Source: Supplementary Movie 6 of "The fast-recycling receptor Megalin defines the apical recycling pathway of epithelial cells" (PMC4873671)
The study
The authors use live imaging and mathematical modelling to follow Megalin, an endocytic receptor of epithelial cells, after it leaves the plasma membrane of MDCK (dog kidney epithelial) cells, and compare its position with markers of different endosomes.

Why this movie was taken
It is one of three 3D movies, each with a different endosome marker, made to check matching 2D movies. A subconfluent MDCK cell was transiently co-transfected with HA-tagged mini-Megalin and Rab11-mCherry, a recycling endosome marker. Surface Megalin was labelled in the cold with a far-red (SeTau-647) anti-HA antibody, then the cell was warmed to 37 °C and filmed by spinning-disc confocal microscopy. The display is a single 3D volume in a box with axes in µm (X to about 25, Y to beyond 30, Z 0 to 16). Colours are not stated; red is most likely the antibody-labelled Megalin, green the Rab11 marker, and yellow their overlap. No clock is printed; the frame interval is not given.

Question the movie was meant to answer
Does Megalin labelled at the surface come to overlap with the Rab11-marked compartment during filming, and if so, when and where?

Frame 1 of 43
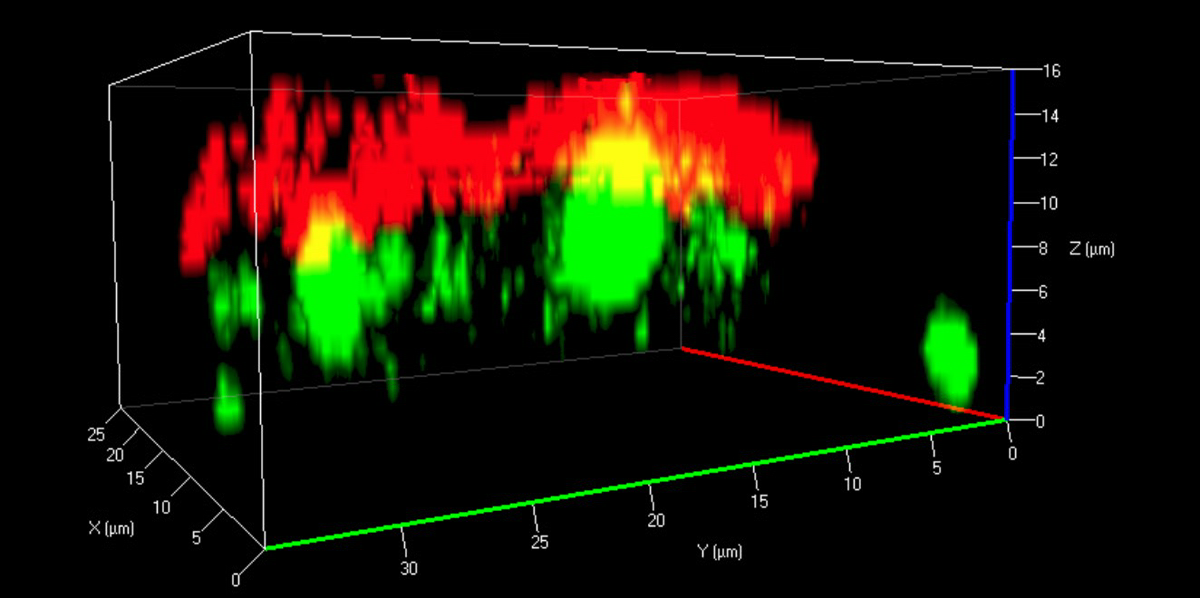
MDCK cells display mini-Megalin, a shortened endocytic receptor, at their surface. The matching 2D movie of the same field shows at least two neighbours, with one large Rab11 mass on each side of their shared border. From other work, Megalin's cytoplasmic tail recruits adaptors that draw it into clathrin-coated pits; it then passes through early endosomes and is mostly returned to the membrane, a route in which Rab11 is implicated (PMC9668066). Rab11, a small GTPase, marks recycling endosomes that in polarised MDCK cells gather beneath the apical surface (PMC9768590). Because antibody bound only receptors exposed in the cold, when endocytosis is nearly stopped, warming releases one cohort whose route can be followed.

That cohort is still mostly at the plasma membrane. Megalin forms an uneven, nearly continuous cap over the upper surface of the cells, with ragged projections that may be microvilli or membrane folds, and little of it reaches deeper cytoplasm. Rab11 lies beneath, in the two masses and many scattered small carriers, many of them along the cell borders. Receptor and recycling compartment already overlap where the tops of both masses meet the cap, and in small spots along its underside. Axial blur, which stretches structures vertically, could merge a membrane with endosomes just below it; the 2D plane, which lies below the cap, finds no Megalin in either mass, so early delivery is the weaker reading. Convincing arrival would be Megalin appearing deeper within the Rab11 masses while the surface cap thins.

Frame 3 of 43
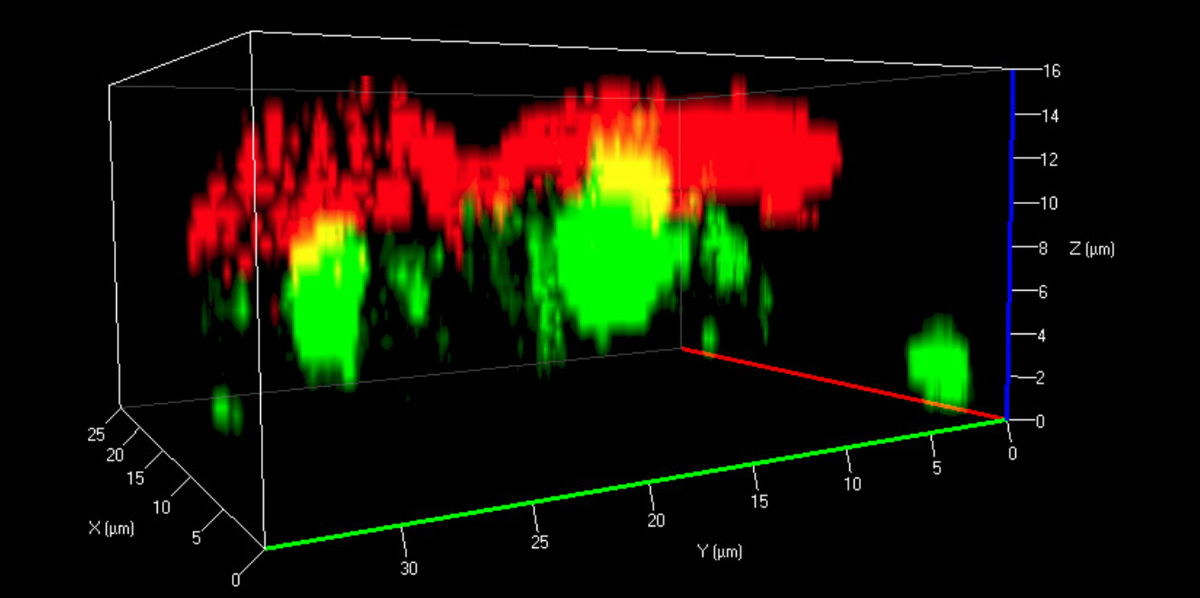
Megalin's labelled cohort is starting to lose its even spread at the surface, but it has not yet moved into the body of the recycling compartment. Over the smaller Rab11 mass the cap has broken into separate clumps with gaps, as expected if receptors gather into endocytic patches and some are internalised, though membrane ruffling could do the same. Beyond the larger mass the dense end of the cap instead spreads outward by about a micrometre, so the surface itself is moving. A thin Megalin spike now dips below the cap between the two masses and persists, and a small spot lies beside the smaller mass; these may be early carriers, or folds in the membrane.

Overlap still sits on the tops of both masses, reaching slightly down one flank of the larger, while the overlapping specks beside it have faded. The larger mass lies about a micrometre lower and the smaller about half that, but the isolated Rab11-positive object away from the cap also drops by about half a micrometre, so drift explains at least part of the shift and transport need not be invoked. The small Rab11 carriers have rearranged between frames, consistent with active traffic at 37 °C.

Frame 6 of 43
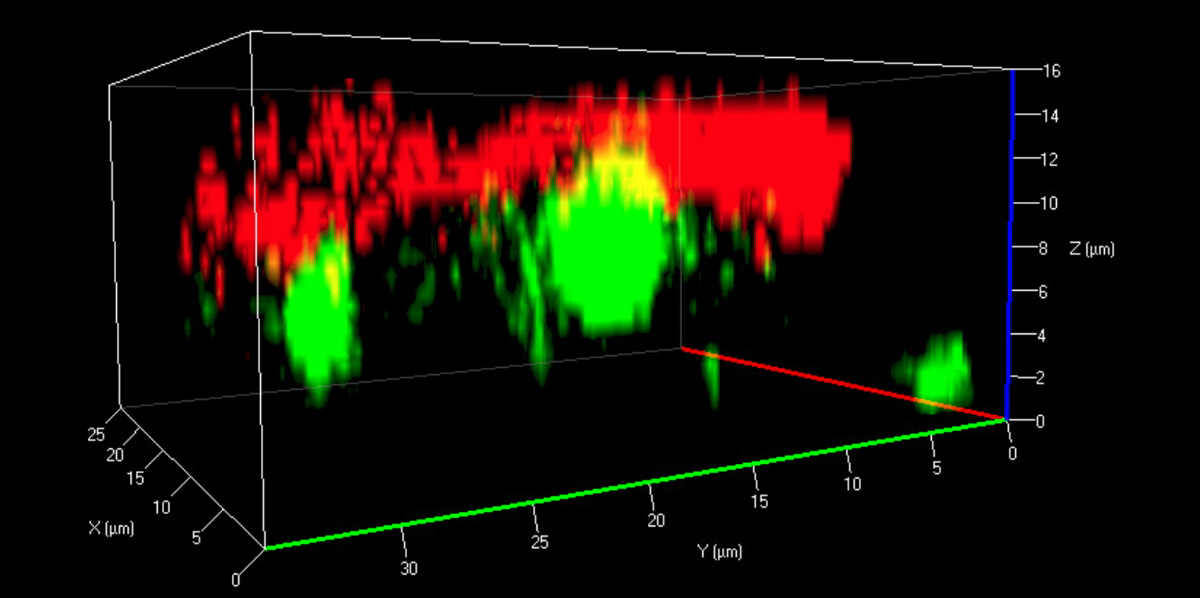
Megalin is probably entering small carriers beneath the surface, but the Rab11 masses are not yet filling with it. The spike between the masses has given way to small, changing spots under the cap, which fits vesicles pinching off better than a stable membrane fold, although no single spot can be followed from membrane to endosome. Beneath the cap's far end, beyond the larger mass, a Megalin spot appears and stays, partly overlapping small Rab11 carriers. This suggests that some early contact with recycling membranes occurs at the periphery.

Over the smaller mass, the broad overlap shrinks to patches and a streak reaching lower along one flank. The mass itself narrows and changes shape, so its tubules and vesicles may be rearranging rather than taking up receptor. The larger mass keeps its overlap at the top, with no clear gain deeper down. Most Megalin remains in the cap, broken up over the smaller mass but dense at the far end.

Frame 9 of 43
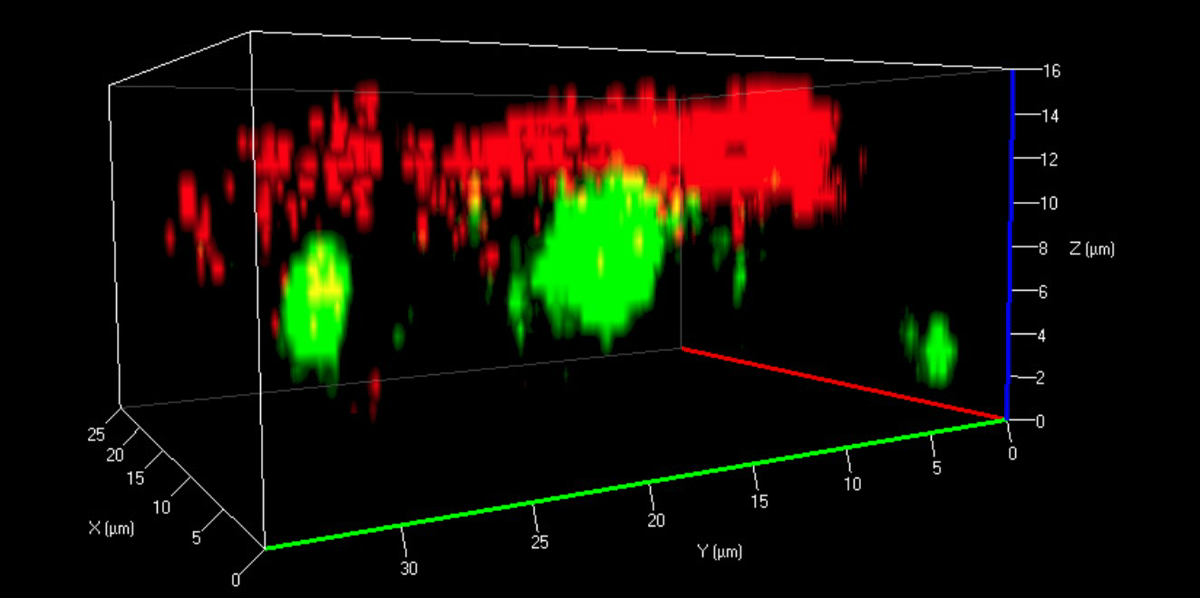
Megalin now appears to be reaching the recycling compartment, first at the smaller Rab11 mass. Overlap there moves from one upper flank to several streaks at mid-depth, then spreads over the upper half with spots lower down. Meanwhile the Megalin sheet just above the mass breaks up and clears, leaving a gap of more than a micrometre beneath the surface clumps, so vertical blur from the cap no longer explains the overlap. The flank streak I attributed to rearrangement was probably early delivery. Receptor in front of or behind the mass could mimic entry in this projection, but the matching 2D movie, a plane below the cap, also shows overlap in about a quarter of this mass by this frame, about 8 minutes into filming.

A few Megalin spots without Rab11 lie beside and below this mass; they may be early endosomes carrying receptor inward. The larger mass loses much of its broad overlap with the cap, but gains a few small spots within, perhaps the start of uptake. Megalin stays dense at the cap's far end, so internalisation looks uneven across the surface. Small Rab11 carriers become sparser, through movement, fusion or bleaching.

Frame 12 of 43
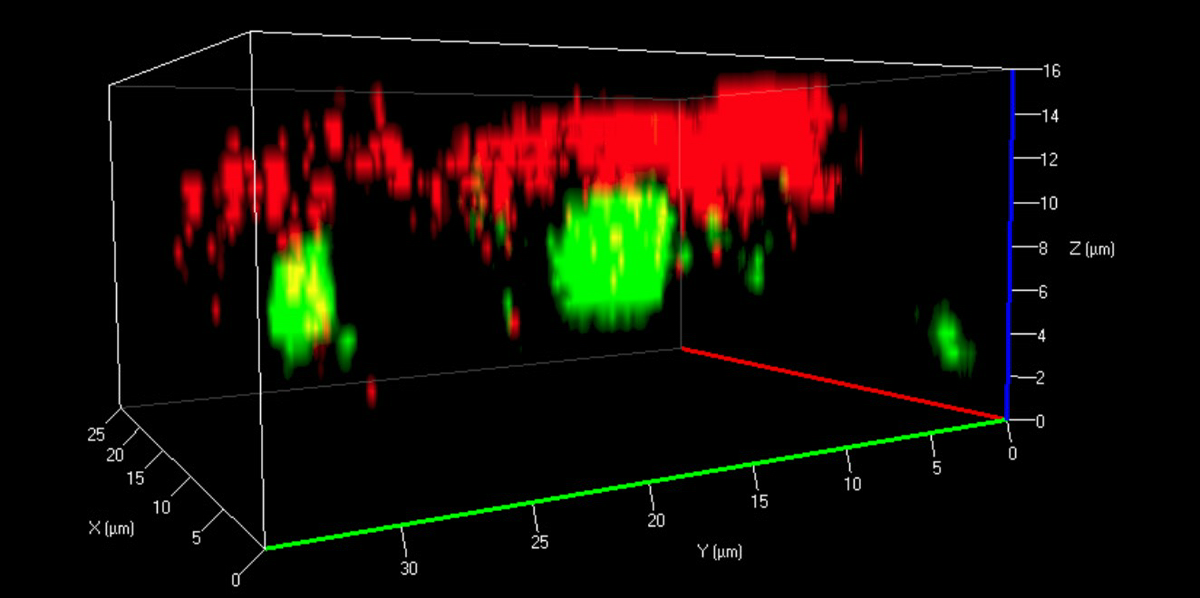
Megalin is spreading further through the smaller Rab11 mass, and the larger one now shows only a slight, patchy entry. In the smaller mass, overlap moves from the centre to both flanks, then forms streaks through much of its depth, reaching low on the flank facing the larger mass. Such shifting suggests that receptor sits in mobile vesicles or tubules within or against a clustered compartment, not evenly mixed through it. Megalin spots also appear briefly beside and below this mass, possibly carriers arriving from several sides. Megalin clumps now touch its top, so the clear gap I relied on earlier has partly closed; blur could explain the uppermost overlap, but hardly the deepest.

In the larger mass, overlap builds along the upper side nearest the dense cap, then shrinks back to about a tenth of the mass as thin streaks, a few of them at mid-depth. The loss at the top probably reflects changing contact with the cap, while the deeper streaks are the better sign of delivery. The dense cap shows no clear loss, so delivery is probably still drawing on a large surface pool. Between the masses, near the border of the two cells, mixed Megalin and Rab11 carriers persist beneath the cap, a plausible peripheral meeting point.

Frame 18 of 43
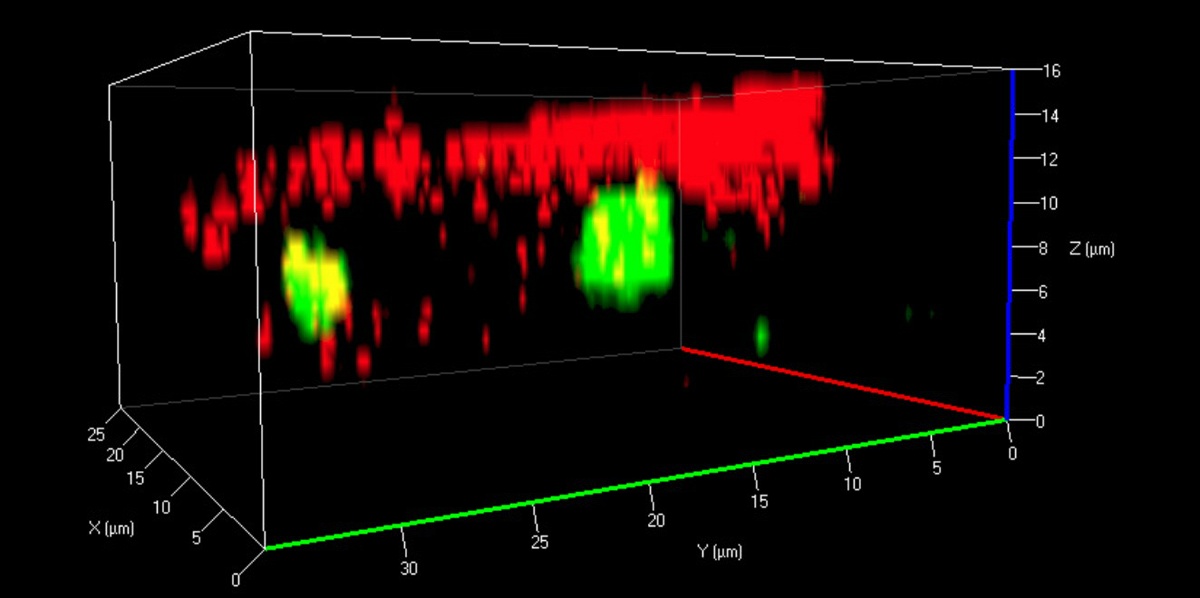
Megalin now fills much of the smaller Rab11 mass, the strongest sign so far that surface-derived receptor enters or packs tightly against the recycling compartment. Overlap is confined to streaks at first, then broadens along the flank facing the larger mass, and finally covers most of the upper and middle part. Columns of Megalin still link cap and mass midway through the interval, but a clear gap has reopened by the end, so blur from the surface cannot explain the gain.

Megalin spots without Rab11 also multiply deep in the cytoplasm, around and below this mass and between the two. They are probably early endosomes carrying receptor inward, though some could be leaving or be on another route. The larger mass lags, with a persistent overlapping tip against the cap and a few deeper streaks.

The mixed carriers between the masses lose their visible Rab11, weakening my idea of a lasting peripheral meeting point. Both masses also shrink, so bleaching may contribute. The far cap remains dense, so much receptor is still at the surface.

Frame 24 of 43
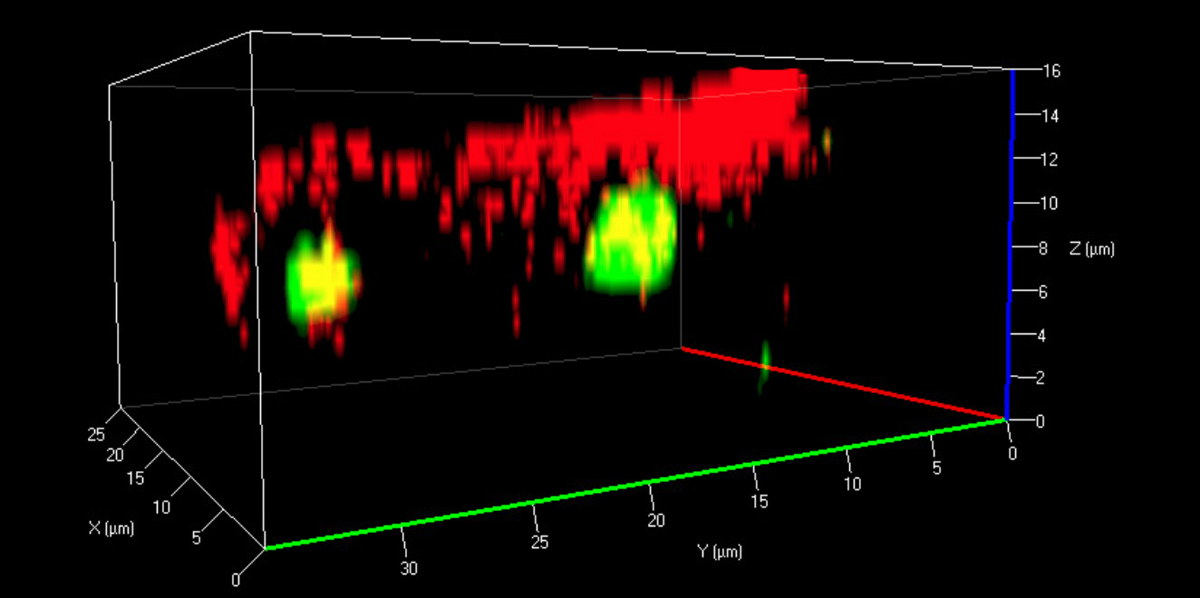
Megalin is now accumulating in the larger Rab11 mass, which is catching up with the smaller. Its overlap, a fifth of the mass at the start, widens from thin streaks within the first three frames of the interval and reaches about half, first along the flank nearest the far cap. It dips briefly near the end, then recovers as a broad patch through the upper and middle part, with Rab11 alone mainly along the rim and base. Because this mass is much bigger, its overlapping area now exceeds that of the smaller one, so its lag partly reflects how much Rab11 there is to fill.

In the smaller mass, overlap holds at about two-thirds to three-quarters, shifting between flanks before it consolidates into a solid core toward the larger mass. Megalin without Rab11 hugs its lower edge and flank, while free spots near the cell base become fewer. Early carriers may be converging on and delivering to this compartment, though some may simply have left or dimmed. The mass becomes shorter and rounder, suggesting rearrangement.

Surface clumps above it grow sparser, consistent with continued internalisation, while the far cap stays dense. A small Rab11 carrier beside that cap acquires Megalin overlap, a possible peripheral encounter.

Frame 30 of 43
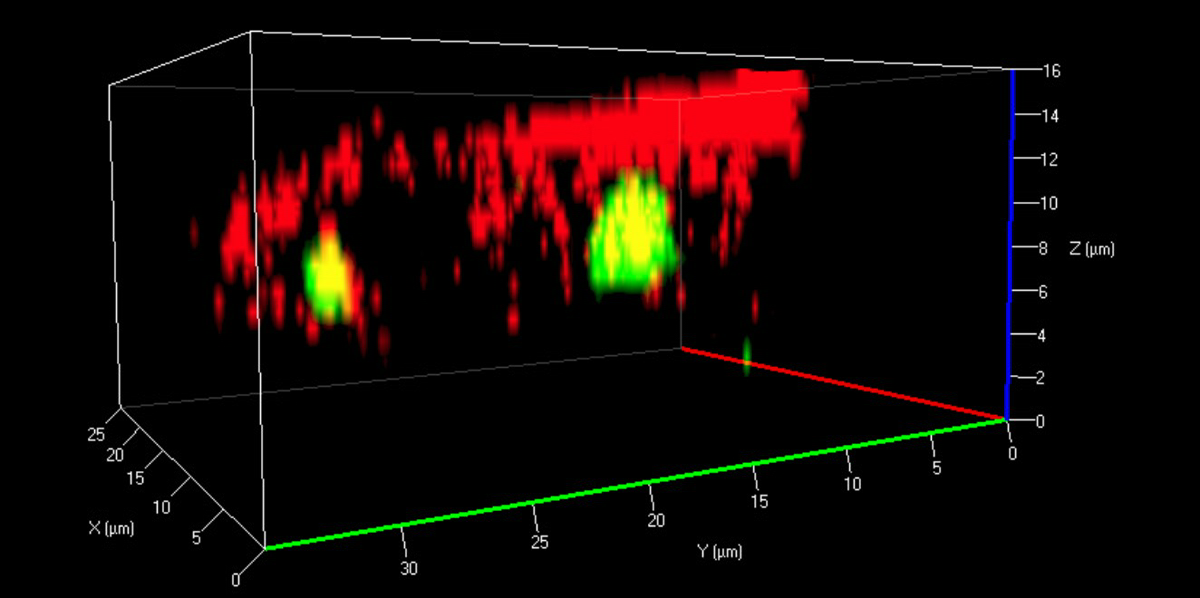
Megalin now occupies most of the smaller Rab11 mass, probably a balance between arriving and departing receptor rather than one-way filling. Overlap spreads almost across the mass early in the interval and stays extensive while the mass narrows, leaving Rab11 alone mainly on its outer flank. Shrinkage by bleaching or membrane rearrangement could raise the overlapping fraction without new delivery. The Megalin tail under this mass persists, then breaks into scattered spots, as if early endosomes there had fused, moved or dispersed; their direction is unresolved.

The larger mass keeps its broad patch and adds to it slowly, from about half to about three-fifths, with overlap shifting between top, flank and base. Its Rab11 area hardly changes, so continued delivery explains this better than shrinkage.

Megalin also gathers in a curtain of spots and columns beneath the cap between the two masses, roughly doubling there. It lies near the border of the two cells, where the matching 2D movie shows a line of Megalin puncta. These may be newly internalised endosomes near the lateral membrane, or receptor on that membrane itself, perhaps returned there. Fewer spots hang on the larger mass's other side. The peripheral Rab11 carrier loses its Megalin almost at once, so that encounter was at most brief.

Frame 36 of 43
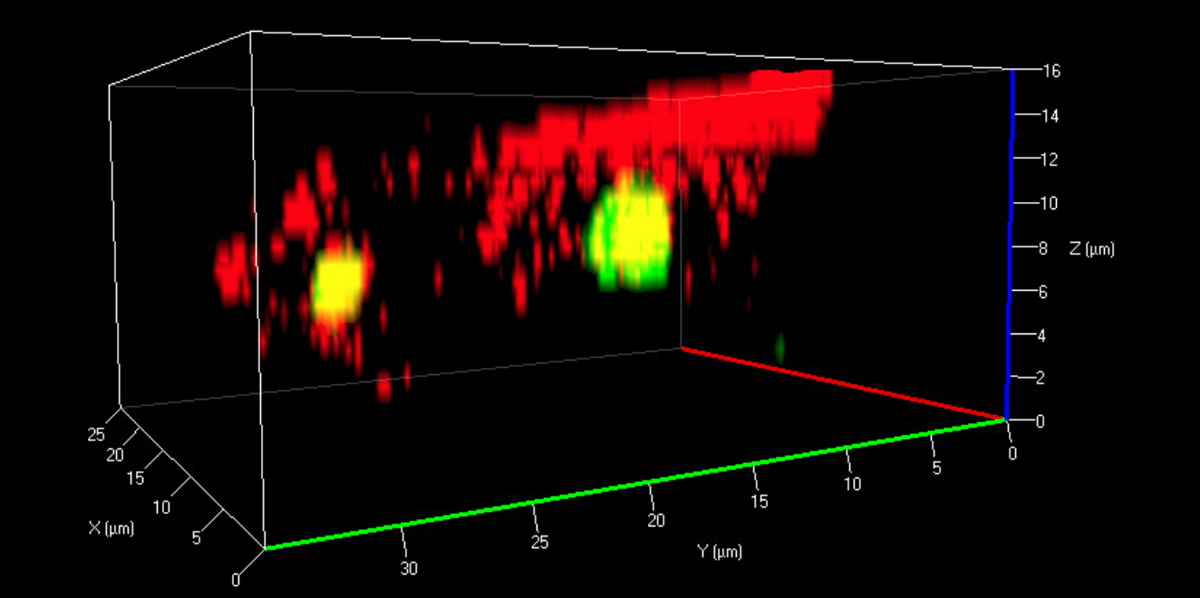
Megalin now overlaps nearly the whole of the smaller Rab11 mass and stays there, so receptor arrival appears to have caught up with or exceeded departure. Rab11 alone briefly reappears at its base, then overlap spreads downward and holds through the second half of the interval, leaving only a thin outer rim without Megalin. The mass changes size little while this happens, so shrinkage is a weaker explanation than continued delivery, although the saturated display cannot show how much receptor has accumulated.

Megalin without Rab11 fringes the top and underside of this mass, probably in early endosomes docking or in carriers leaving. A few spots appear near the cell base and persist; they could be recycling, heading elsewhere, or on basal membrane.

The larger mass, after a slight dip, climbs from about three-fifths to about three-quarters overlap and holds there, strongest toward the far cap; its base and opposite flank stay partly Rab11 alone. Its size also stays nearly constant, which again favours delivery. Surface clumps over the smaller mass thin further, but the far cap remains a large, uneven reserve.

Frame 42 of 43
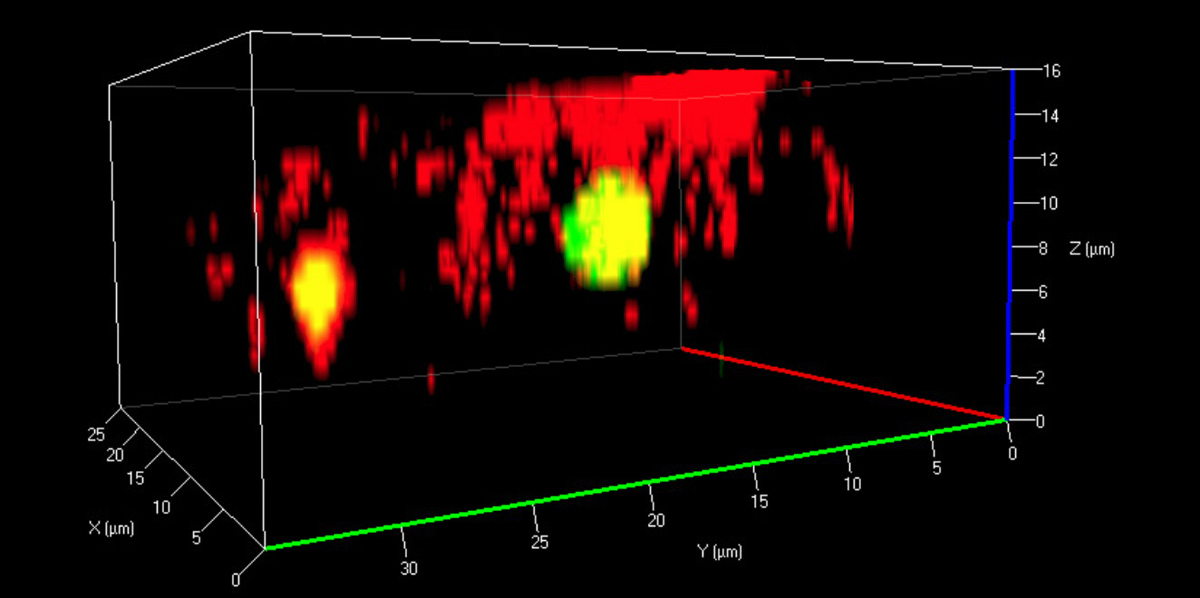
Megalin keeps concentrating around both Rab11 compartments, and the larger mass adds to a load it already held. Its overlap stays near four-fifths, reaching the base only in streaks until the last frames, when most of the base fills and Rab11 alone remains mainly on the flank facing the smaller mass. Arrival and recycling probably both continue.

Megalin now extends beyond the Rab11 core of the smaller mass, forming a surrounding shell from mid-interval and, in the last two frames, a tail toward the cell base. The visible Rab11 core shrinks as the shell appears, so dimming or rearrangement of Rab11 exposes part of it, but the outer Megalin boundary also grows a little. The matching 2D movie shows the shell within one plane, so vertical blur is not its main cause. Early endosomes may be clustering there, or recycling carriers leaving.

The far cap's edge draws in by about 2.5 µm and the cap fragments, with more Megalin spots beneath and beyond it. Both Rab11 masses and a small Rab11 spot near the cell base move the same way by about a micrometre, and the cap's total projected area falls by less than a tenth, so displacement of the cells is the main explanation. Internalisation may contribute, but the cap is cut off by the volume's top, which prevents firm attribution.

